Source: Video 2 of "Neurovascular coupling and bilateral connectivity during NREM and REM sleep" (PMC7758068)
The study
The authors record neural activity, behaviour and blood volume in un-anaesthetised, head-fixed C57BL6/J mice that pass between wake, NREM and REM sleep.

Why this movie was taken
It is the NREM example in a set of three (awake, NREM, REM). No fluorescent label is used. Right: whisker camera (top), intrinsic optical signal (IOS) camera viewing cortex through a thinned-skull window under 530 nm light (middle; grey scale is reflectance change ∆R/R, -15 to 15%; more haemoglobin absorbs more light, so darker means more blood), and eye camera (bottom). Left, top to bottom, against time: whisker angle (black) and heart rate (orange); change in total haemoglobin ∆[HbT] (red, µM); spectrograms of cortical and hippocampal local field potential power (1-100 Hz; blue to yellow, -100 to 100% change). Bars above the plots give the state assigned by a random forest classifier: dark green awake, light blue NREM. The time axis covers 0-200 s; no scale bar.

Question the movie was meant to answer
What do the whiskers, eye, heart rate, cortical blood volume and neural activity do during NREM sleep?

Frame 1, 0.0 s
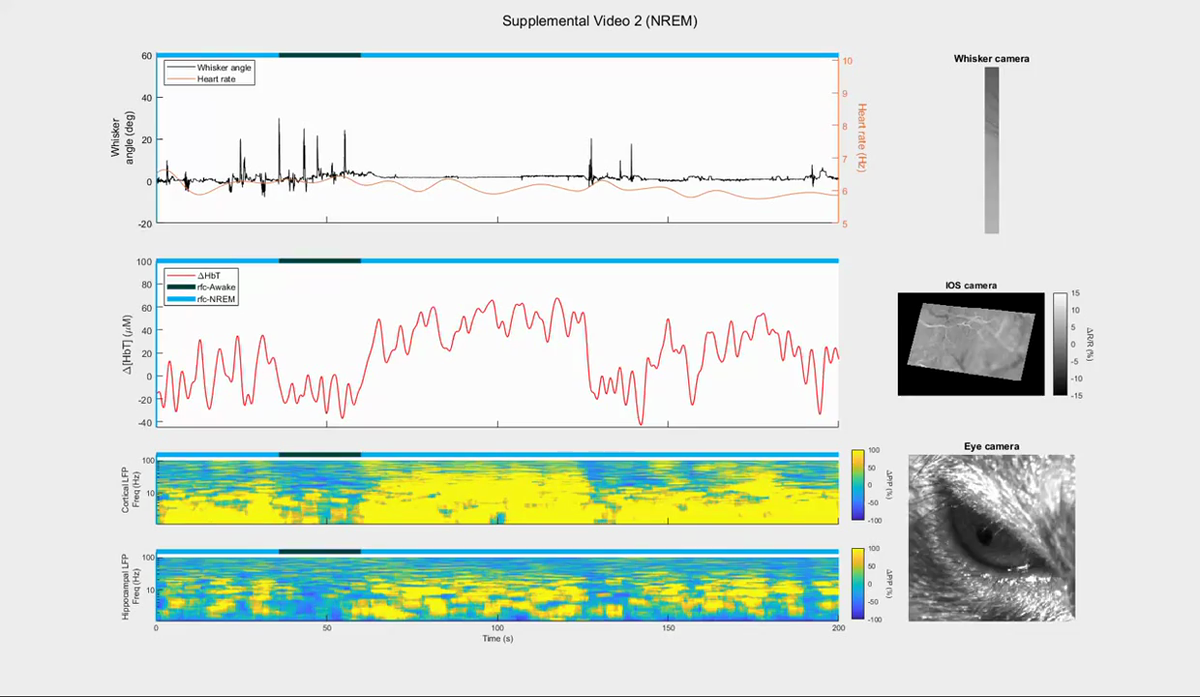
The system is the somatosensory cortex of a head-fixed mouse and the blood supply that serves it. Pial arteries branch over the surface and feed penetrating arterioles, whose smooth muscle sets how much blood the tissue holds. Local neurons can dilate these arterioles, while arousal-linked inputs such as noradrenaline from the locus coeruleus can constrict them, so sleep can alter blood volume through both routes. The movie asks how tightly vessels, neurons and body follow one another in NREM sleep.

At the start the classifier scores the mouse as NREM. The whiskers rest near 0° and the heart beats at roughly 6.5 Hz. The pupil is moderately wide, not a pinpoint, so arousal tone is probably not at its lowest; in NREM sleep the pupil is thought to be set largely by parasympathetic outflow (PMC9099715). The eyelids are open, so an open eye does not mean wakefulness here. Cortical low-frequency power is raised, consistent with synchronised slow activity. Total haemoglobin is already about 15 µM below baseline: a branching set of surface vessels is brighter than the mid-grey tissue, so these probably hold less blood than at reference. Light sleep with some arousal tone and partly constricted arteries would fit all of this.

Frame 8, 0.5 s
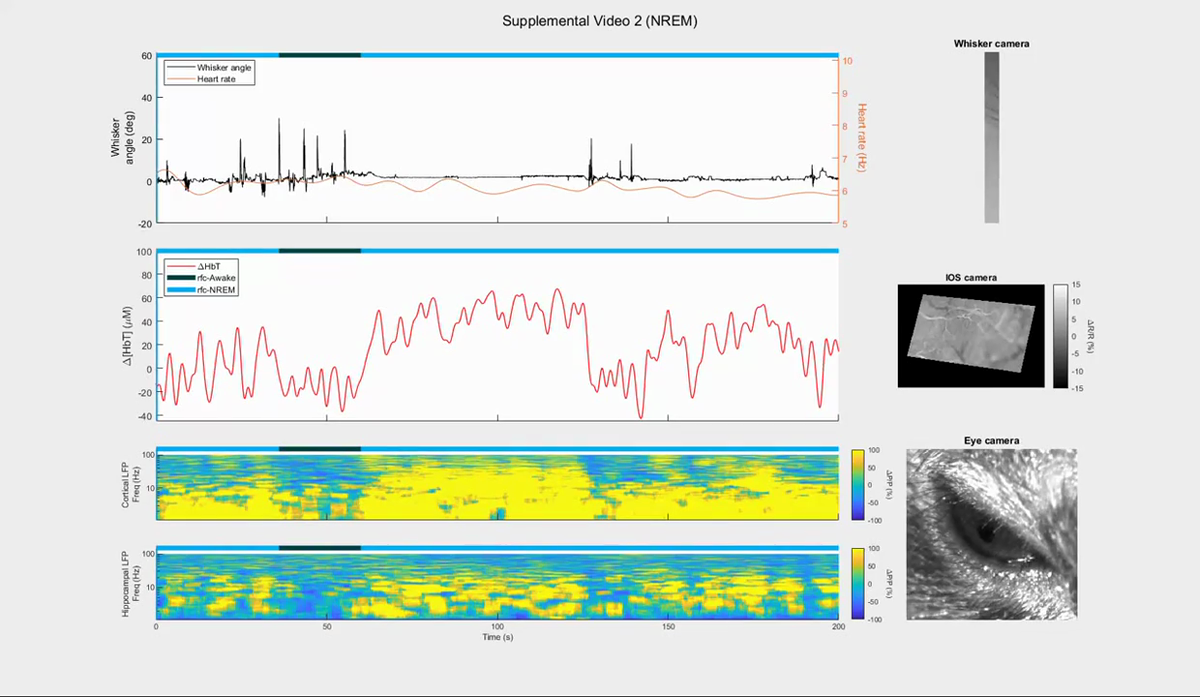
The sleeping cortex did not visibly change state in this half second. The pupil stays moderately wide and the whisker pad is still. Arteriolar smooth muscle usually takes about a second or more to change vessel diameter after its drive changes, so a nearly steady blood volume, about 15 µM below baseline, is expected over this interval.

The branching surface vessels, probably pial arteries, remain brighter than the surrounding tissue, which fits relatively narrow vessels holding less blood. The tissue between them may be slightly paler, but the difference is too small to call a constriction. NREM is therefore not a fixed state of dilation: this sleep, with its moderately wide pupil, starts with low blood volume.

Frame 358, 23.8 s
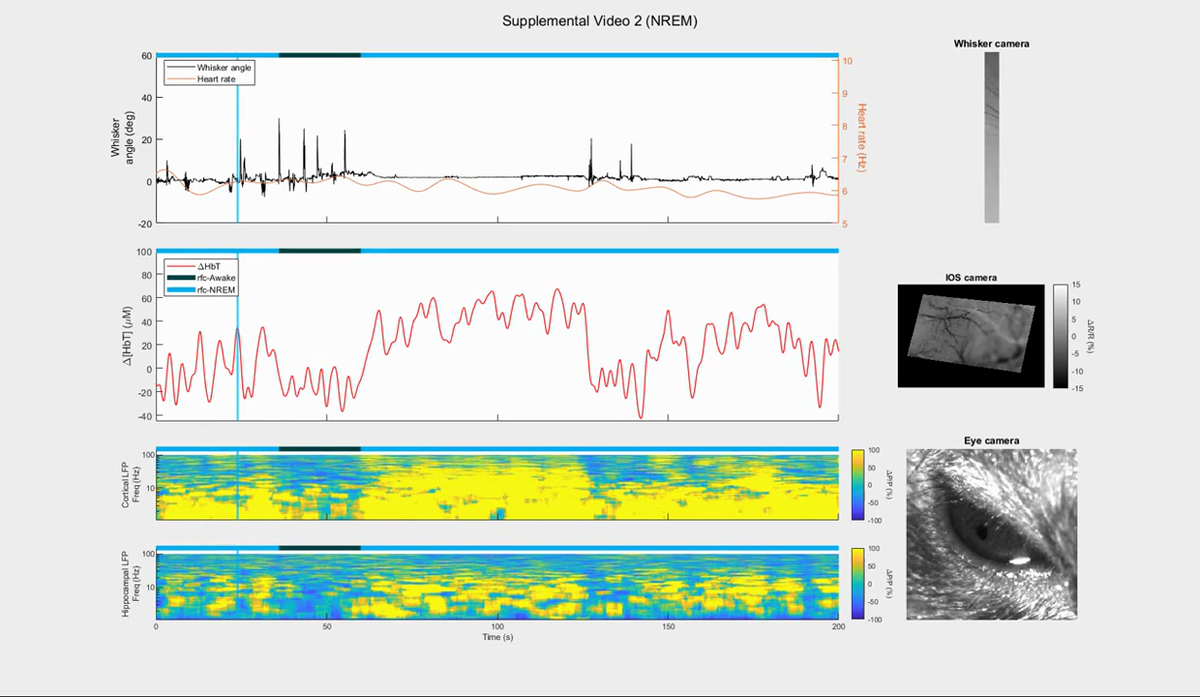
The sleeping cortex repeatedly fills with blood and empties, as its arterioles probably dilate and constrict in slow cycles, while small pulses of arousal keep interrupting light NREM. Total haemoglobin swings between about -30 and +35 µM with peaks every 4-6 s, a period typical of the 0.1-0.3 Hz vasomotion reported in pial arteries of other NREM-sleeping mice (PMC9941497). The surface branches and surrounding tissue are pale at the 16 s trough, then darken together to the present peak. The same branches have flipped from bright to dark, which strengthens their identification as pial arteries. A broad vessel across the window stays comparatively pale; it may be a vein, which changes volume less and more slowly.

The pupil is not steady: it widens near 4, 9 and 14 s, the first two with small whisker movements, and each time blood volume falls about a second later. It then shrinks to roughly a third of its starting area by 22 s and is just beginning to widen again. Some emptying may therefore be arousal-linked constriction, noradrenergic for instance, superimposed on vasomotion. The heart slows from about 6.6 to 5.9 Hz and partly recovers without following each swing, so cardiac rate alone is unlikely to drive them. The classifier reads NREM throughout. Whisker movements at about 22 s precede this latest peak, so a brief movement-related neural drive may also contribute.

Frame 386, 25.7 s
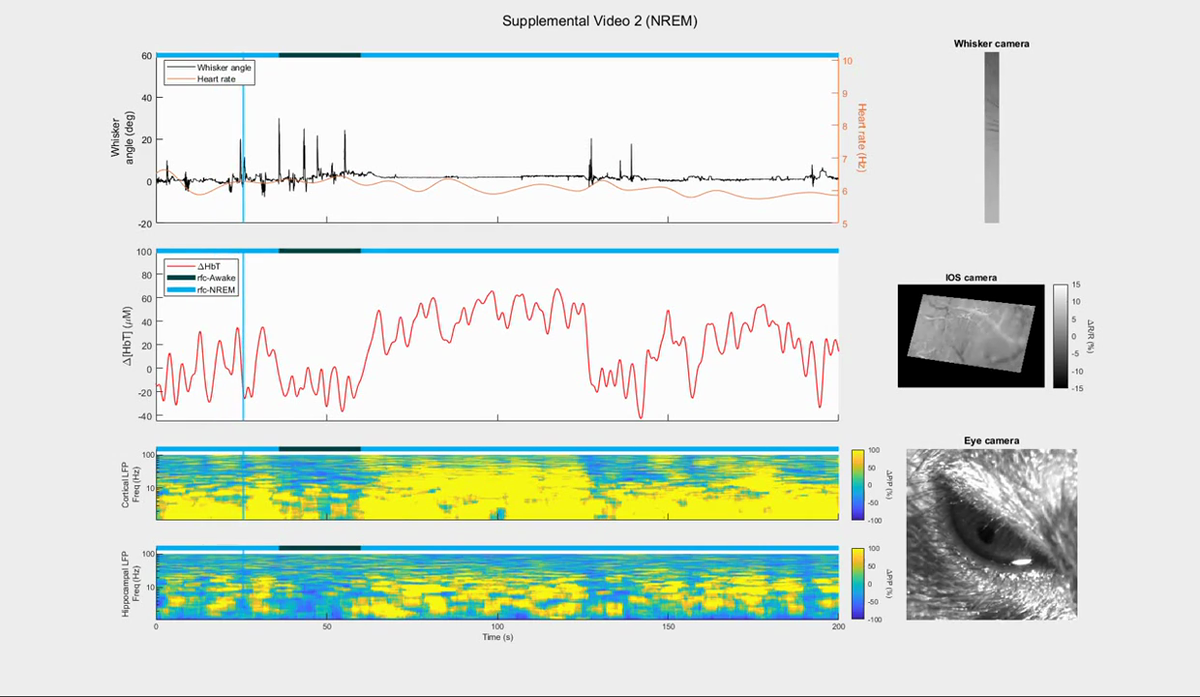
The cortical vessels constrict abruptly, probably in a micro-arousal too brief for the classifier to score as waking. Total haemoglobin falls about 60 µM in 2 s, to roughly -25 µM. The tissue pales steadily, and many fine arterial branches turn from darker to brighter than it by 25.1-25.7 s, while other branches stay dark and empty less completely.

The pupil begins to widen at about 23 s, while the vessels are still filling, and its area has roughly tripled by 25.7 s. The whiskers jerk to about 20° only near 24.7 s, and again, more weakly, near 25.8 s. The order is thus pupil, then vessels, then whiskers, so movement is unlikely to be the cause. A shared upstream signal fits better: noradrenaline from the locus coeruleus could constrict arterioles, accompany pupil dilation and favour movement, though it is not measured here. In other head-fixed sleeping mice, arterioles also constrict during micro-arousals within NREM (PMC9941497). The slow heart-rate trace shows no matching jump. Cortical power above 30 Hz slips from slightly raised to baseline, so weaker neural dilatory drive could contribute, as could spontaneous vasomotion.

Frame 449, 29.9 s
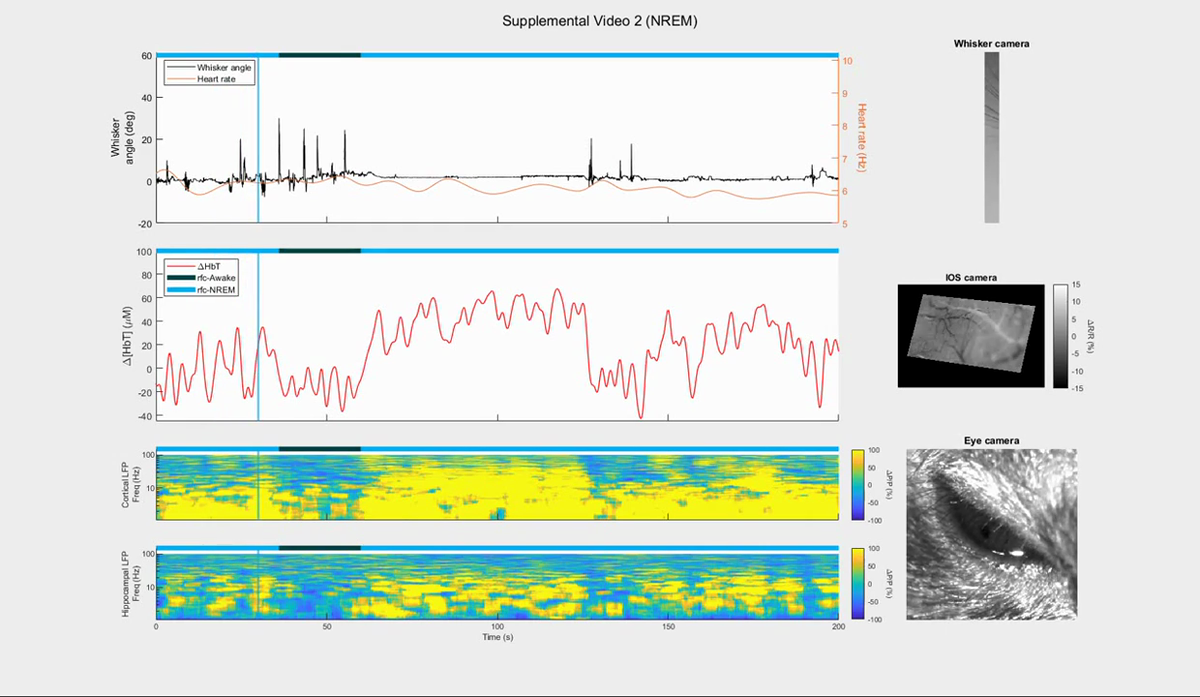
The cortical arteries stay constricted for about 2-3 s after the micro-arousal, then dilate again while the classifier still reads NREM. Total haemoglobin holds between about -17 and -25 µM until roughly 28 s, then climbs to about +20 µM. The fine branches lose their brightness by 29.2 s and are dark by 29.9 s as the tissue around them fills, while the broad pale vessel changes little, which supports reading it as a vein.

The lids partly close by 26.4 s and reopen only part-way, probably a blink or squint ending the arousal. The pupil shrinks to less than half its arousal area over the same seconds, so arousal tone has probably fallen; waning noradrenaline would let smooth muscle relax, though it is not measured here. Cortical power up to about 30 Hz strengthens as the vessels refill, so returning sleep-related neural drive could also dilate them. A delayed response to the whisker jerks at 24.7 and 25.8 s is less likely, because functional hyperaemia usually begins within 1-2 s. Heart rate stays near 6.3 Hz, so local vessel tone, perhaps with spontaneous vasomotion, remains the better explanation.

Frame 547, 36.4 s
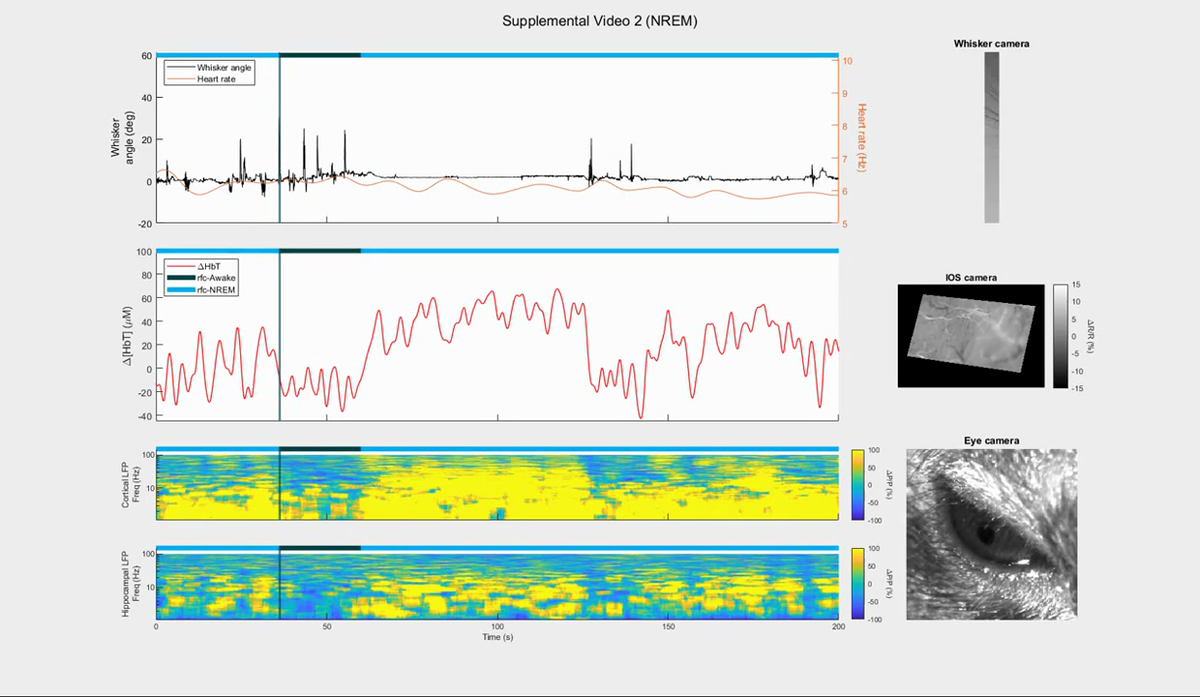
The mouse wakes, and its cortical arteries constrict in two steps. The arterial branches first finish filling, darkest near 31 s with total haemoglobin about 35 µM, as cortical and hippocampal power peak. Blood volume then falls to about 11 µM by 33 s and rebounds slightly to 16 µM at 34 s, while the pupil stays at its smallest and the classifier still reads NREM. A second drop takes it below zero, to about -12 µM by 36.4 s; several upper branches turn bright, though a lower branch stays dark and empties less.

The pupil starts to widen at about 34.5 s and has nearly quadrupled in area by 36.4 s. The lids open further, the whiskers jerk to about 30° at 36 s and the classifier switches to awake. Cortical and hippocampal power decline around this transition, consistent with loss of synchronised sleep activity. The second constriction begins with the pupil and before overt waking, so the jerk cannot have started it; rising noradrenergic tone and less sleep-related dilatory drive could both contribute. The first step comes without any pupil sign, despite small whisker movements near 31-32 s, so it may be ordinary vasomotion or a response to fading neural drive. The smoothed heart rate shows no matching jump.

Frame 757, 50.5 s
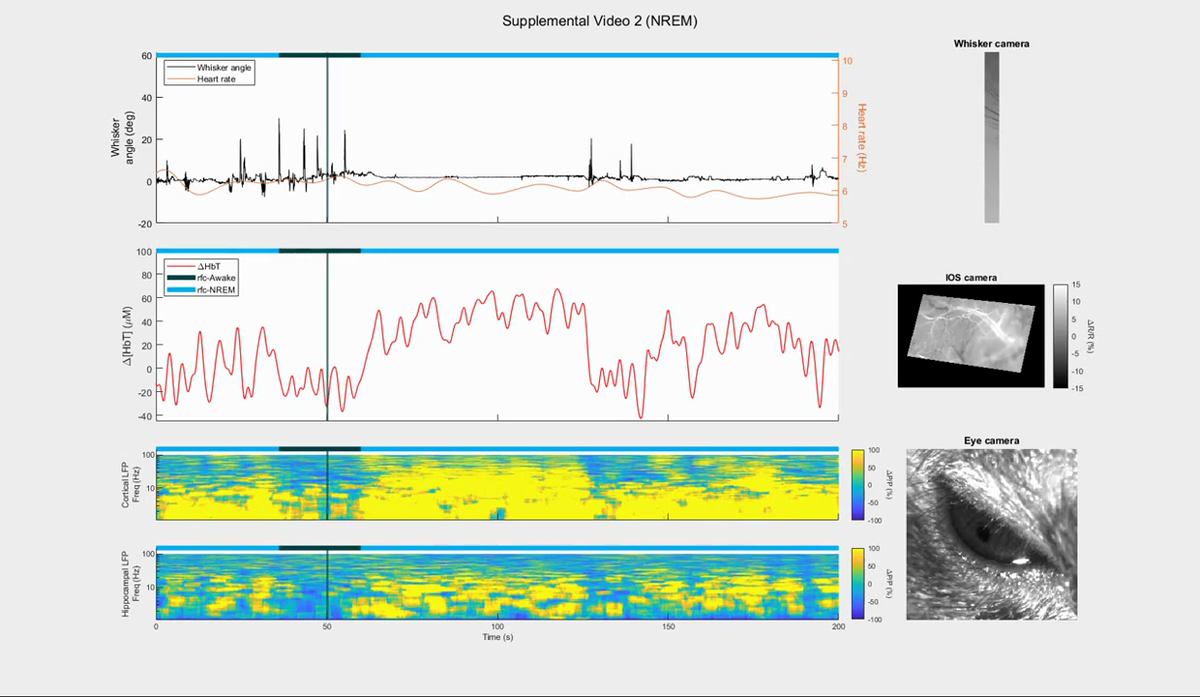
The awake cortex holds less blood than it did in most of the preceding sleep, probably because arousal tone keeps its arteries narrow while sleep-related dilatory drive is low. Total haemoglobin stays between about 0 and -30 µM, without the +30 µM peaks of earlier NREM. Low-frequency cortical and hippocampal power is reduced, most clearly toward 50 s, fitting loss of synchronised slow activity. The pupil stays wider than in the sleep just before, and pulses.

Vessels keep cycling around this lower level: volume peaks near zero at 44.5 and 48.3 s, dips to about -20 µM at 47 s, and falls to -30 µM at about 50 s, with branches bright again. Whisker jerks at 43.2 and 47.2 s each precede a peak by just over a second, and the pupil is widest around those peaks, so brief functional hyperaemia followed by renewed constriction is a likely sequence. The refilling never restores the sleep peaks. Heart rate stays near 6.3 Hz, again pointing to local vessel tone.

The broad vessel does not follow these cycles. It grows steadily brighter from about 40 s and stays bright through each refilling, as expected of a vein that slowly loses volume while arterial supply is low. Several darker lower branches may also be veins.

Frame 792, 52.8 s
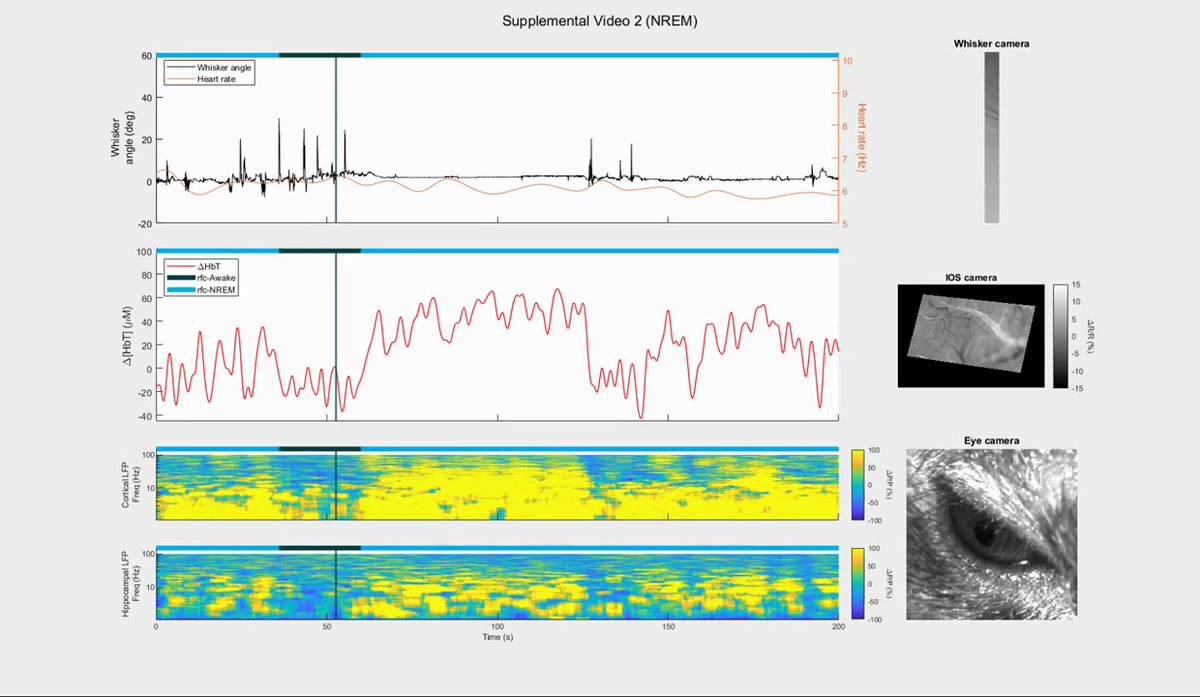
The awake cortex refills partly, as its smaller arteries probably dilate in another brief cycle rather than because sleep has returned. Total haemoglobin climbs from about -30 µM to near zero in roughly 2 s, still short of the +30 µM sleep peaks, and is just turning down again. The fine branches lose their brightness by about 51.3-51.7 s and then stand out darker than the tissue, which darkens with them.

The pupil doubles in area over the same 2 s, so arousal is rising, not falling, as the vessels fill. This differs from earlier NREM, where a widening pupil went with emptying. A small whisker movement near 51.3 s falls within the pulse, so movement-related neural activity may add functional hyperaemia; yet refilling has already begun by 50.5 s, so whisking probably did not start it, and vasomotor rebound is an alternative. The classifier still reads awake, and low-frequency cortical power remains below its sleep level. Heart rate rises only slightly, to about 6.4 Hz.

The broad vessel stays strongly pale while its smaller neighbours darken, again behaving as a slow vein rather than as their parent artery.

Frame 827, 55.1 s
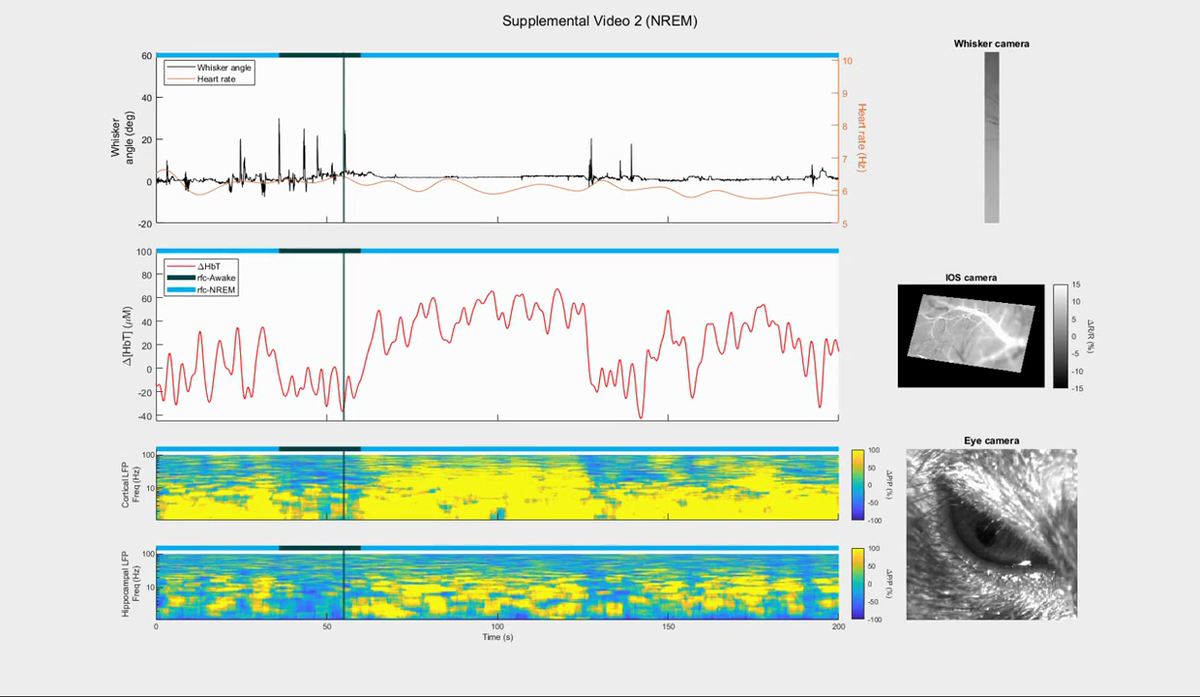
The awake cortex constricts again to its lowest blood volume so far, and only then do the whiskers jerk. Total haemoglobin drops from about zero to roughly -35 µM by 54.5 s. The tissue pales mostly between 53.2 and 54.3 s, and the upper branches turn from dark to bright by about 53.9 s.

The jerk, to roughly 25°, comes at about 55 s, when the vessels are already starting to refill, so it cannot have caused the emptying. The pupil has been wide since about 52.5 s, one to two seconds before the deepest constriction. This order, pupil, vessels and then whiskers, was also seen near 24.7 and 36 s and fits an arousal signal such as noradrenaline that narrows arterioles and favours movement. Ordinary vasomotion remains possible, and heart rate stays near 6.4 Hz.

The broad vessel keeps brightening, across its whole width, and several lower branches stay darker than the tissue. Both are compatible with veins, which change volume more slowly than arteries. The classifier still reads awake.

